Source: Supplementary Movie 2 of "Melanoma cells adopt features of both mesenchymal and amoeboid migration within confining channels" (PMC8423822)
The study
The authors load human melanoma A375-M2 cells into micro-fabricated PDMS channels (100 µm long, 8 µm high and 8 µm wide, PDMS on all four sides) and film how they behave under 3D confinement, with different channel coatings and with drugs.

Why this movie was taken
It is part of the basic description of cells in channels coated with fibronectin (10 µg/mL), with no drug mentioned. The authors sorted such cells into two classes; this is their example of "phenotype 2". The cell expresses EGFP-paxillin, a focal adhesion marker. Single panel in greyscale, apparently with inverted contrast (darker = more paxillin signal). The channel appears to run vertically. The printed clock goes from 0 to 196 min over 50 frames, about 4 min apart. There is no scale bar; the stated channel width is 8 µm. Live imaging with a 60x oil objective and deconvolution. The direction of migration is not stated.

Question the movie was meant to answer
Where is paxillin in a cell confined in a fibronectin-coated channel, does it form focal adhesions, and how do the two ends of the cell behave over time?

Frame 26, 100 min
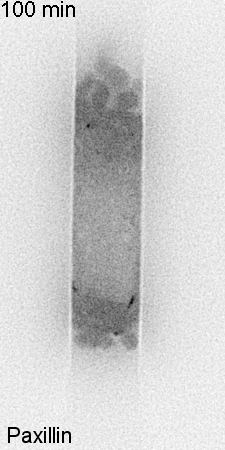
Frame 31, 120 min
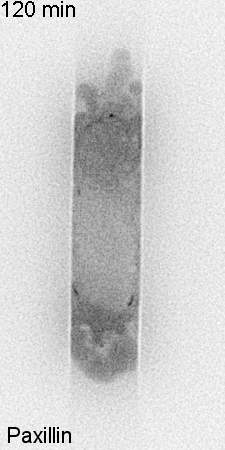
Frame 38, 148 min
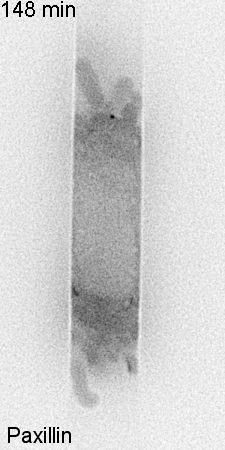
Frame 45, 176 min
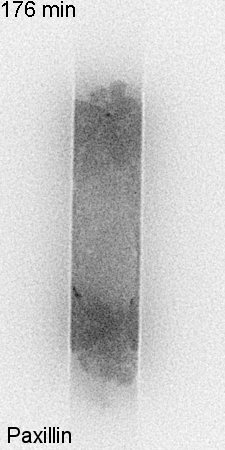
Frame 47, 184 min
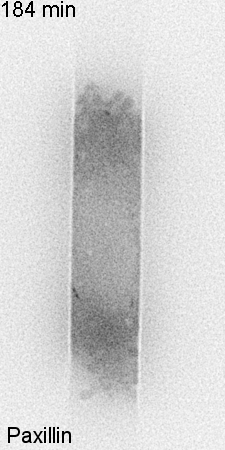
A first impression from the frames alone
A compact, non-elongating paxillin spot sits at the base of the blebs and dims when the bleb bases merge. Seen: a spot first distinct at about 104-116 min stays within about 0.5 µm to 168 min, staying round while lobes turn over on both sides. At 148 and 168 min the base of a long lobe lies close to it. At 172 min, when the margin becomes smooth and cytoplasm passes outside it, the spot dims sharply and later sits about 0.4 µm to one side. Known: mature focal adhesions usually elongate along actin tension, and this one does not. Inference: it may pin membrane and cortex to a wall and divide neighbouring blebs, or it may be a paxillin aggregate, a podosome-like dot or an adhesion seen end-on.

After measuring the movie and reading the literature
A lasting adhesion dot where blebs begin
In one melanoma cell squeezed in a fibronectin-coated channel, one tiny paxillin dot stays put for about an hour where the body meets its blebs; its dimming is partly a focus effect, and no effect on the blebs could be shown.

What speaks against the finding comes first. The claim that the spot divides blebs failed the one test this movie allows: notches in the outline lie near its column in 8-18% of usable frames, against 20-26% for an average column (only 11-12 frames, overlapping lobes). The tests of what it is (a second adhesion marker, FRAP, depth, ablation) cannot be run here. Everything below is one spot in one cell.

What is seen: at the upper end, where dense cytoplasm meets the blebs, one compact paxillin spot appears at 104 min, is missing at 108 min, and is then detected in 22 of 22 frames to the end. The detector finds nothing in a control region. From 116 to 168 min it keeps its place to about 0.1 µm while blebs come and go, although along the channel there is no fixed mark to exclude stage drift. It stays round, 0.4 x 0.3 µm, near the optical limit, whereas plaques near the nucleus are 0.8-1.7 µm long.

It is not special in kind. The same rim bears elongated plaques from the beginning, one of which shrinks to the same round form by 100 min. The paper's figure, in the bottom plane, points to adhesions on this rim, and its text places some adhesions at the sides or base of blebs. Earlier peaks at the same point are no more than chance (2 of 23, 2.9 expected).

The dimming at 172 min is mixed. Brightness follows two signs of focus (rho about 0.7), 172 min is a hazy frame, the spot also fades at 152 and 160 min, and partly recovers at 180 min. But focus explains only half the variation: all seven frames from 172 min lie below its prediction, and the spot falls to 0.54 of its level while a plaque at the other end keeps 0.90. Some true loss is likely, with a 0.4 µm shift. Its cause is untested; merging bleb bases is one event, and a broad lobe passed over the spot at 156 min without dimming it.

Best explanation (about 70%, inferred): a small, long-lived focal adhesion on the rim beneath the blebs. A paxillin aggregate (about 18%) is not excluded; the spot also responds to focus in the opposite direction to the lower plaques, so its depth is unknown. The nearest paper is the source itself. Paxillin and vinculin clusters in blebbing osteoblasts last a minute or two. What remains new is the hour-long persistence of one spot, n = 1; the only other paxillin movie does not repeat it (0 of 1).

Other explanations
1. Dimming is caused by bleb bases merging: about 10%. For: observed brightness is below the focus prediction in 7 of 7 frames f44-50, loss exceeds that of the lower-left plaque (0.54 vs 0.90), and the shift starts at f44. Against: only 1 event; f44 is a hazy frame like f39 and f41, when the spot also falls; partial recovery at f46; a lobe covers the spot at f40 without dimming. Cause untested.
2. The spot pins or divides blebs: about 5-10%. The available test came out against it: at four thresholds a notch lies within 3 px of the spot column in 8-18% of usable frames (n 11-12), against 20-26% for the average column; the same column scored 6-26% before the spot. A first nearest-notch test seemed favourable (5.6 vs 10.1 px), but 17-56% of columns do better across thresholds. Low power because lobes overlap.
3. EGFP-paxillin aggregate or cytoplasmic body: about 18%. For: round, near resolution limit, no growth, depth unknown. Against: SD about 0.1 µm for about 50 min beside moving cytoplasm; sits on the adhesion rim.
4. Podosome-like dot or adhesion seen end-on: about 5%; untestable without actin or z.
5. Noise, camera defect or repeated frames: excluded.

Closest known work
Nearest: PMC8423822 (opened, source): same cell; adhesions at bleb sides/bases are already stated. Left as new: one compact spot there lasts at least from 112 to about 168 min almost without moving (n = 1).
PMC3460167 (passages opened): GFP-paxillin aggregates in ATP-induced protrusions of blebbing osteoblasts; same marker. Differs: half-lives of a minute or so, rarely seen in TIRF, drug-induced.
PMC4544565 (passages opened): vinculin clusters in the same system, about 67 s assembly and 99 s disassembly, at high-traction sites. Differs in lifetime and stimulus.
PMC12869658 (passages opened): PaxB in Dictyostelium blebbing; no fixed spot at bleb bases in the passages read.
PMC13213987 (abstract only): invaginations at the bleb base gather membrane proteins transiently; not paxillin.
PMC6686007 (abstract only): small dynamic paxillin adhesions in another setting.

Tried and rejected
Noise (0 control detections). A repeatedly used adhesion site before 104 min: I claimed this in my first draft; 2 of 23 peaks against 2.9 expected, withdrawn. Brightness tracking cytoplasm outside the spot (rho -0.30, p 0.19). Notch or bleb divider (favourable in a check, failed). Roundness as unique. Dimming fully due to focus (about half the variance; 7 of 7 late frames below prediction). Dimming as plain bleaching (lower-left plaque keeps 0.90, spot 0.54). Lower plaques as a y fiducial: the peak finder hops along the elongated plaques, so it is unusable. First outline script crashed and was rewritten.

